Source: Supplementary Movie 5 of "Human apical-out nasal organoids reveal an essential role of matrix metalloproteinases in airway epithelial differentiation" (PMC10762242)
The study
The authors grow nasal epithelial progenitor cells from patients with chronic rhinosinusitis in a hydrogel of collagen I, alginate and hyaluronic acid. Growth medium is used to Day 10, then differentiation medium to Day 24. They ask what matrix metalloproteinases (MMPs), enzymes that degrade extracellular matrix, do during differentiation.

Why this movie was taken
It is the drug-treated counterpart of a movie of untreated differentiated organoids. From Day 10 the cultures received actinonin, an inhibitor of several MMPs (25 µM, twice a day); the text links this movie to Day 24. It is a single grey-scale transmitted-light view with no fluorescent marker, so nothing is colour-coded. The methods say ciliary beating was recorded with the Sisson-Ammons Video Analysis system. No labels, clock or scale bar are visible in the frames supplied; frame interval and magnification are not stated. The caption gives only the movie number, so treatment and day come from the main text.

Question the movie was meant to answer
Is there ciliary beating in an organoid differentiated with the MMP inhibitor, and if so, where and what does it look like?

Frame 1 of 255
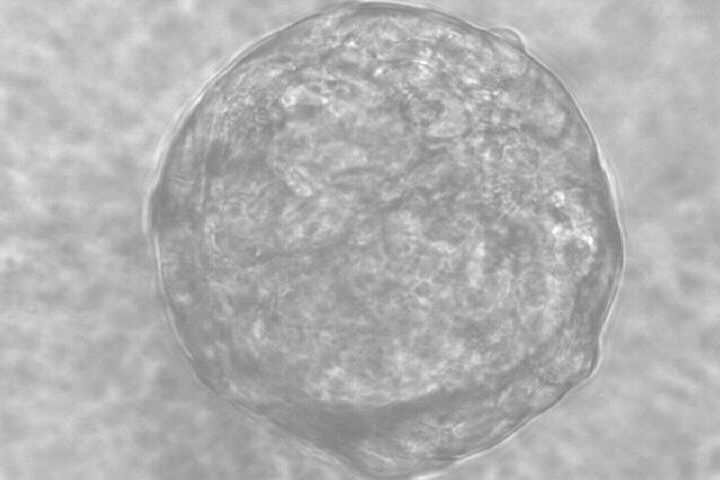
Nasal epithelial progenitors have built a closed, roughly spherical organoid, held in a collagen I, alginate and hyaluronic acid gel. In airway epithelium generally, basal progenitors give rise to mucus-secreting cells and to multiciliated cells, whose hundreds of motile cilia, driven by axonemal dynein, beat several times a second and move mucus. Surrounding matrix usually directs the apical side inward, yet about 60% of airway organoids in one collagen-diluted matrix were apical-out (PMC9089294). In Supplementary Movie 4, probably the untreated counterpart, cilia beat along the organoid's outer edge, so cilia here may face outward too, though this view cannot establish polarity. MMPs could affect differentiation by loosening the matrix around the cells or by releasing growth factors and cell-surface proteins; actinonin from Day 10 tests whether cells lacking much of that activity still make working cilia.

The organoid looks intact: its outer boundary is smooth and continuous, with only a small bulge and a few shallow indentations, and no cells are seen migrating into the gel. A darker peripheral band, broadest along one side, probably represents epithelial wall seen edge-on, around a granular centre where overlapping cells and perhaps luminal material blur together. No single clear lumen stands out. Refractile clusters near the wall could be secretions, debris or apical surfaces. Cilia cannot be resolved, and a still frame cannot show beating; local, rapid, repeating motion would be the evidence.

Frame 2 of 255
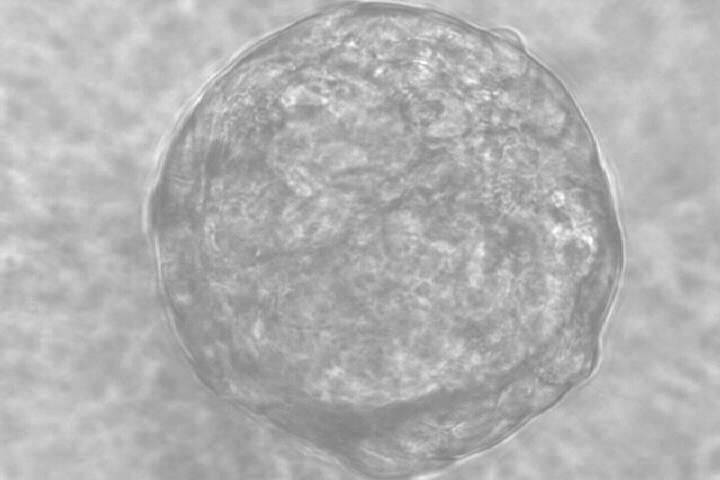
The organoid shows no movement that can be assigned to cilia over this single interval. The epithelial wall, its small bulge, the refractile clusters and the fine striations within the wall all keep their shape and position, and only faint changes in grain appear, no larger than the flicker expected between neighbouring frames. Granular material inside the organoid is not visibly displaced either, so there is no sign yet of fluid or mucus being stirred.

This does not show that actinonin-treated cells lack working cilia. Airway cilia typically beat at roughly 5 to 15 cycles per second, and if this recording was made at the high frame rates usual for beat analysis, two successive frames would probably cover only a fraction of one stroke. Cilia lying out of focus or beneath overlapping cells could also go unseen. A patch that repeatedly shifts and returns while its surroundings stay still would be better evidence.

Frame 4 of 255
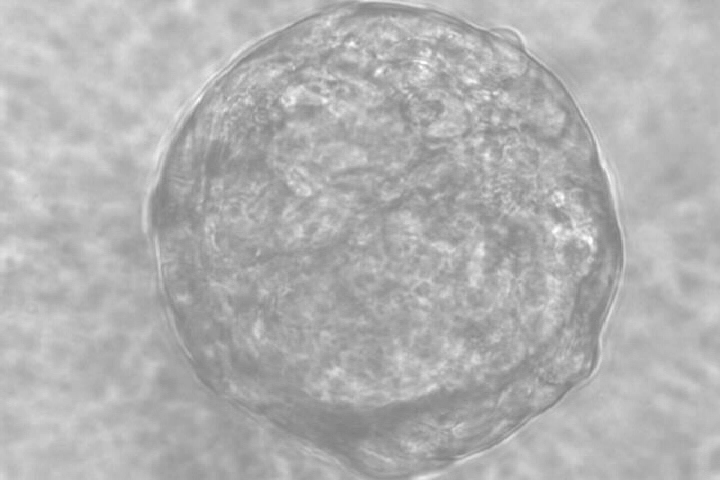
The organoid again shows no movement that can be assigned to cilia. The wall, the shallow notch in its outline and the bright refractile cluster just inside it keep their shape and position, and the granular interior changes only in faint texture, no more than ordinary flicker. Neither stirred luminal material nor a cell surface that shifts and returns can be seen.

The still outline says little about ciliary function, because epithelial walls usually remodel over minutes to hours, far slower than a ciliary stroke. It does show that the organoid is not drifting or being jolted, so any later local flutter would be easier to attribute to cilia. Two frames are probably still only part of one beat, if recording was fast. Absent, immotile or simply out-of-focus cilia all remain possible, so an effect of actinonin cannot yet be judged.

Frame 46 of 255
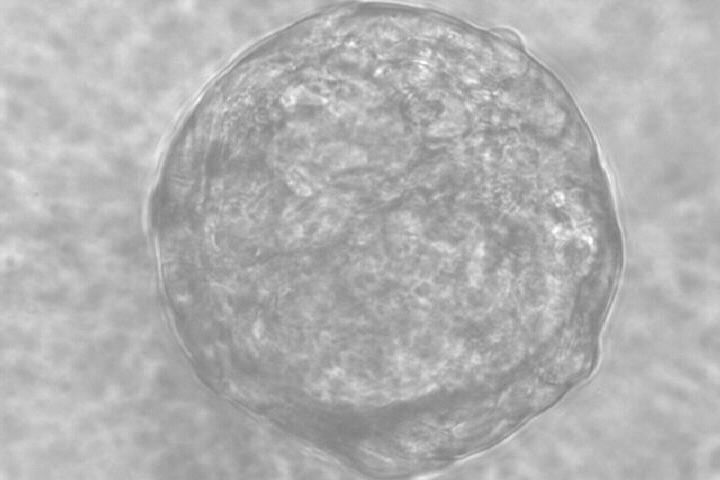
Cilia are probably beating in two small patches inside the organoid's outline, while the rest of the epithelium stays still. One patch follows a bright interior fold well inside the wall; the other lies near the organoid's centre. In each, fine texture shifts out and back through about one and a half cycles in this interval, a cycle lasting roughly 27 frames. The excursion is very small, so side-by-side frames look almost identical. The motion repeats locally while the neighbouring cells and gel do not follow, which fits dynein-driven strokes and argues against drift or vibration of the whole culture.

The outer edge, the patch of fine cell outlines and the refractile cluster show no such rhythm. Thus some multiciliated cells probably formed and work under actinonin, but only few are active in view. Nothing is carried away: the texture returns to its starting place, so the strokes may be too weak, too local or too loaded with mucus to drive visible flow. The patches could be cilia seen face-on above or below the focal plane, or cilia in an internal cleft.

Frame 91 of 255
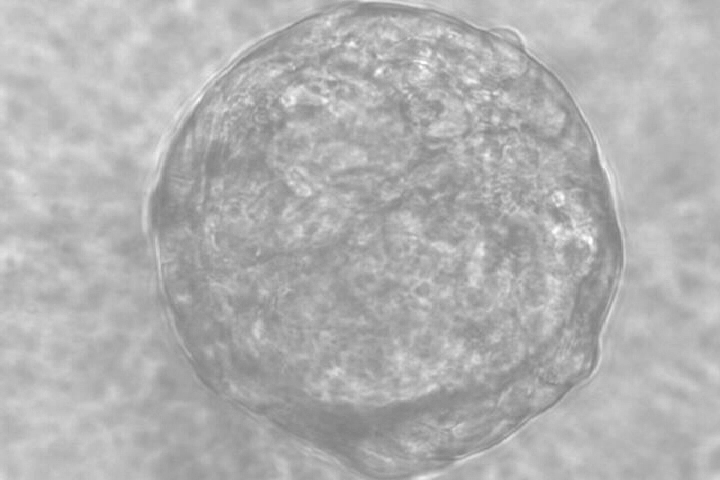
The two patches keep beating, through a little over one and a half further cycles, at the same places and the same slow rhythm. Such regular repetition, confined to small areas, is what working cilia produce; random flicker, cell crawling or slow settling would not return on schedule. Half of the central patch runs slower, at about 30 frames per cycle against 27 for its other half. These neighbours are therefore not locked together, which suggests separate multiciliated cells or groups, each with its own rate, and makes a shared vibration of the microscope or gel unlikely.

The refractile cluster beside the wall remains in place and shows no rhythm, so it is probably part of the cells or held in thick mucus, away from any active cilia. The outer wall is still as well. With actinonin, ciliary activity in this view is sparse and patchy, but it is present. The intact wall gives no sign that the cells are breaking up or being shed, although outline alone is a poor test of cell health.

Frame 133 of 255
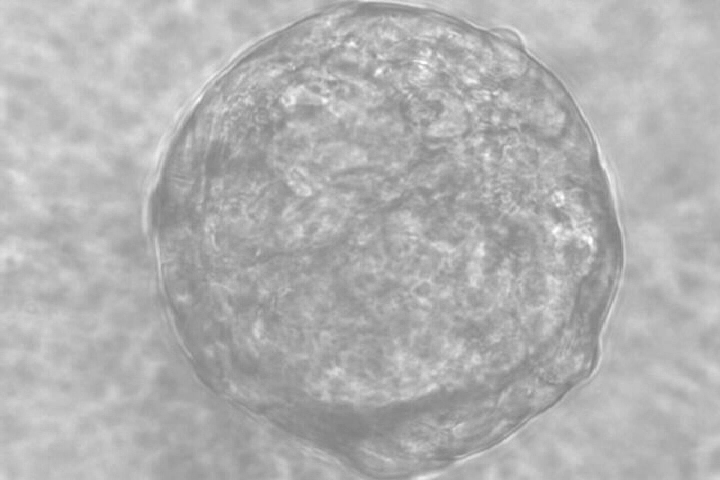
Beating continues in the two patches without a pause, while the rounded cell-like profile beneath the wall and the refractile cluster show no ciliary rhythm. The out-and-back motion along the interior fold spans a longer strip than one cell would be expected to occupy, so a small group of multiciliated cells may lie there; the cell borders cannot be traced to confirm it.

The rate is the striking feature. One cycle takes about 27 frames here, but about 8 to 12 frames in Supplementary Movie 4, probably the untreated counterpart. If both were recorded and exported at the same frame rate, beating is roughly two to three times slower under actinonin. Slow beating could reflect short or immature cilia, less ATP for dynein, a heavier load of mucus, or simply a cooler dish. Beating epithelium exists, so a complete failure to make motile cilia is no longer a tenable reading; fewer, weaker or slower cilia is the likelier effect to test.

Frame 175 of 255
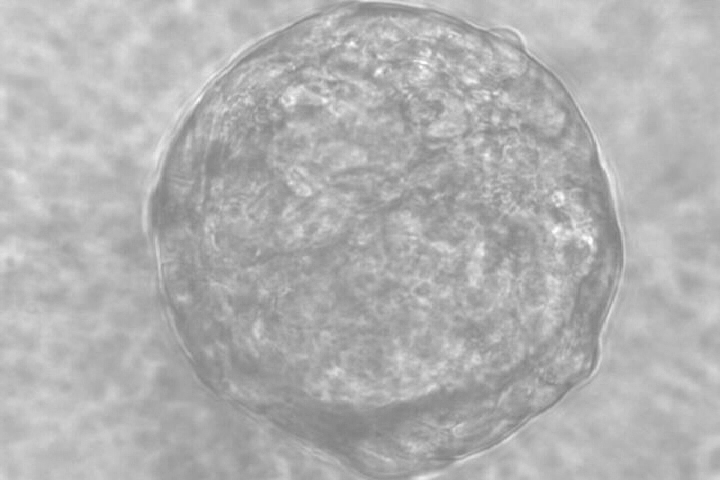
The two beating patches persist through another cycle and a half, and a third, much fainter spot, nearer the broad dark side of the wall, also follows a similar rhythm. Together, tissue moving clearly at the beat covers only about 3% of the organoid's outline. The patch of fine, closely packed outlines between the rounded profile and the refractile cluster is probably cells or their surfaces seen face-on, yet it shows no rhythmic motion, so cells there are probably not ciliated, or their cilia are still or out of focus.

After actinonin, then, ciliary activity is a mosaic: small active groups in a mostly quiet epithelium. That pattern would fit incomplete or delayed differentiation, in which only some progenitors have become working multiciliated cells, better than a general block of dynein in every cell. It does not prove it, because one focal plane samples only part of a thick sphere. A stain such as acetylated tubulin would show whether the quiet cells lack cilia or carry cilia that do not move.

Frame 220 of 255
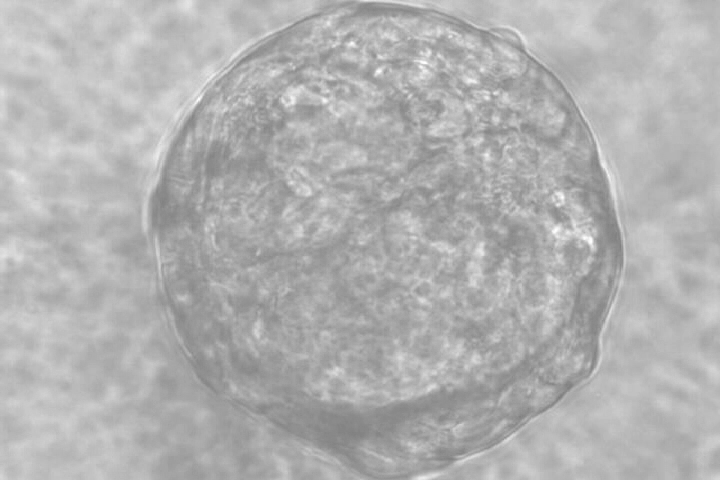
The organoid as a whole stays at rest, while its small ciliated patches go on beating at an unchanged rate. The ring and short rod-like profiles in the refractile cluster keep their shape and spacing and do not follow the beat, so whatever they are, no ciliary force reaches them visibly. No material streams past the active patches either; the same texture swings and returns.

The organoid does not rotate. In other work, nasal spheroids with outward-facing cilia can spin when free in fluid (PMC5364668), but this one is held in gel, and two small patches would probably deliver too little force to turn it anyway. The outer edge is more informative: no part of it flutters, whereas cilia in Supplementary Movie 4, probably the untreated counterpart, beat strongly along part of the edge and stir particles in the gap outside. Under actinonin, the lack of edge beating and of stirred particles points to sparser or weaker cilia, and perhaps to less open space for them to move in.

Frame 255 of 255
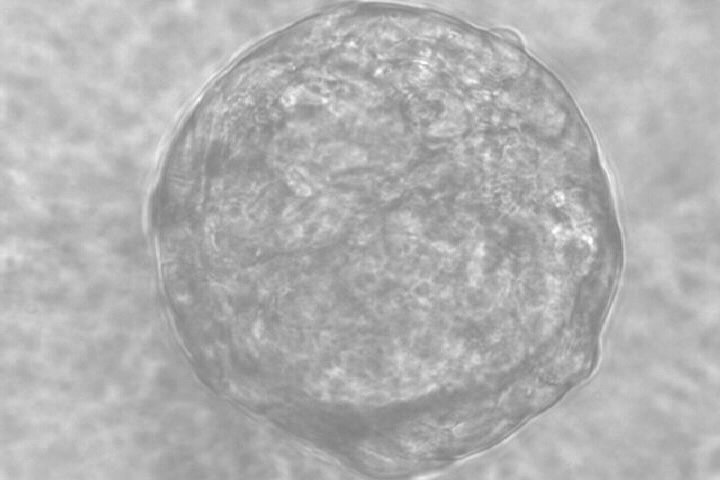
The organoid ends the recording with its two patches still beating, so the activity is sustained and not a brief burst. The upper wall, fine cell outlines and refractile cluster remain without rhythm to the last frame.

Ciliary beating is therefore present under actinonin, but it is sparse, small in excursion and slow. This is what would be expected if MMP activity helps progenitors become abundant, well-working multiciliated cells, while not being absolutely required. Other routes remain open. Actinonin also inhibits aminopeptidase N (PMC7972841) and mitochondrial peptide deformylase, and has been linked to lower aerobic respiratory capacity (PMC3722014), so a reduced ATP supply could slow dynein without any MMP involvement. Delayed differentiation, or gel left undegraded against the cilia, could also limit their strokes. Separating these would need several treated and untreated organoids recorded at the same temperature and frame rate, a ciliary stain and a more selective inhibitor; one organoid in one focal plane cannot do it.

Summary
Nasal progenitors held in a collagen, alginate and hyaluronic acid gel have formed a closed organoid with a continuous epithelial boundary. In airway epithelium generally, such progenitors produce secretory cells and multiciliated cells, whose dynein-driven cilia move mucus. Actinonin from Day 10 tests whether this still happens when several MMPs are inhibited.

Most of the organoid stayed still from frame 1 to frame 255, but two small patches beat rhythmically throughout, completing about nine cycles. One follows a bright interior fold and the other lies near the centre; a third spot is much fainter. A cycle lasts about 27 frames, or about 30 in one half of the central patch, so neighbouring groups are not locked together. The excursion is very small, which is why single frames look alike. The outer edge, fine cell outlines and refractile cluster show no such rhythm. No material is visibly transported, and the organoid neither rotates nor drifts.

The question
Answered for this view: yes, there is probably ciliary beating. It is confined to small patches covering about 2 to 3% of the organoid's outline, and it is weak, regular and sustained. No beating is seen at the outer edge. Individual cilia are not resolved, so cilia are inferred from local, repeating motion that the surrounding tissue and gel do not share.

In Supplementary Movie 4, probably the untreated counterpart, cilia beat along part of the outer edge and stir particles outside, with a cycle of about 8 to 12 frames. If the frame rates match, beating here is roughly two to three times slower. At 80 to 100 frames per second, as is usual for such recordings, it would be about 3 to 4 Hz; healthy nasal spheroids average about 9 Hz in other work (PMC5364668). The actual frame rate is not stated. The result fits reduced, but not abolished, ciliary function under MMP inhibition. One organoid per condition, one focal plane and actinonin's other targets prevent a firm cause.

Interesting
The active patches lie within the outline, not at its edge. They may be outward-facing cilia seen face-on above or below focus, or cilia facing an internal cleft. Missing a clear lumen need not mean failed differentiation, because the organoid in Movie 4 beats outward. Confidence in either reading is low. Focus series through the whole organoid, then confocal sections stained for ZO-1 and acetylated tubulin, would decide.

The slow rate is clear in frames per cycle, but its cause is not. Shorter cilia, low ATP, thick mucus, gel pressing on the cilia or a cooler dish could each slow the stroke. Measuring ciliary length and ATP, washing away mucus, and recording both conditions at one temperature and frame rate, with a more selective MMP inhibitor, would separate them.

The refractile cluster near the side wall, with its ring and short rods, shows no beat and stays in place. It could be thick mucus, dead-cell remains or material inside cells. I am fairly sure it is not driven by cilia and unsure what it is. MUC5AC and cleaved caspase-3 staining, with tracking of injected beads, would distinguish these and measure flow.

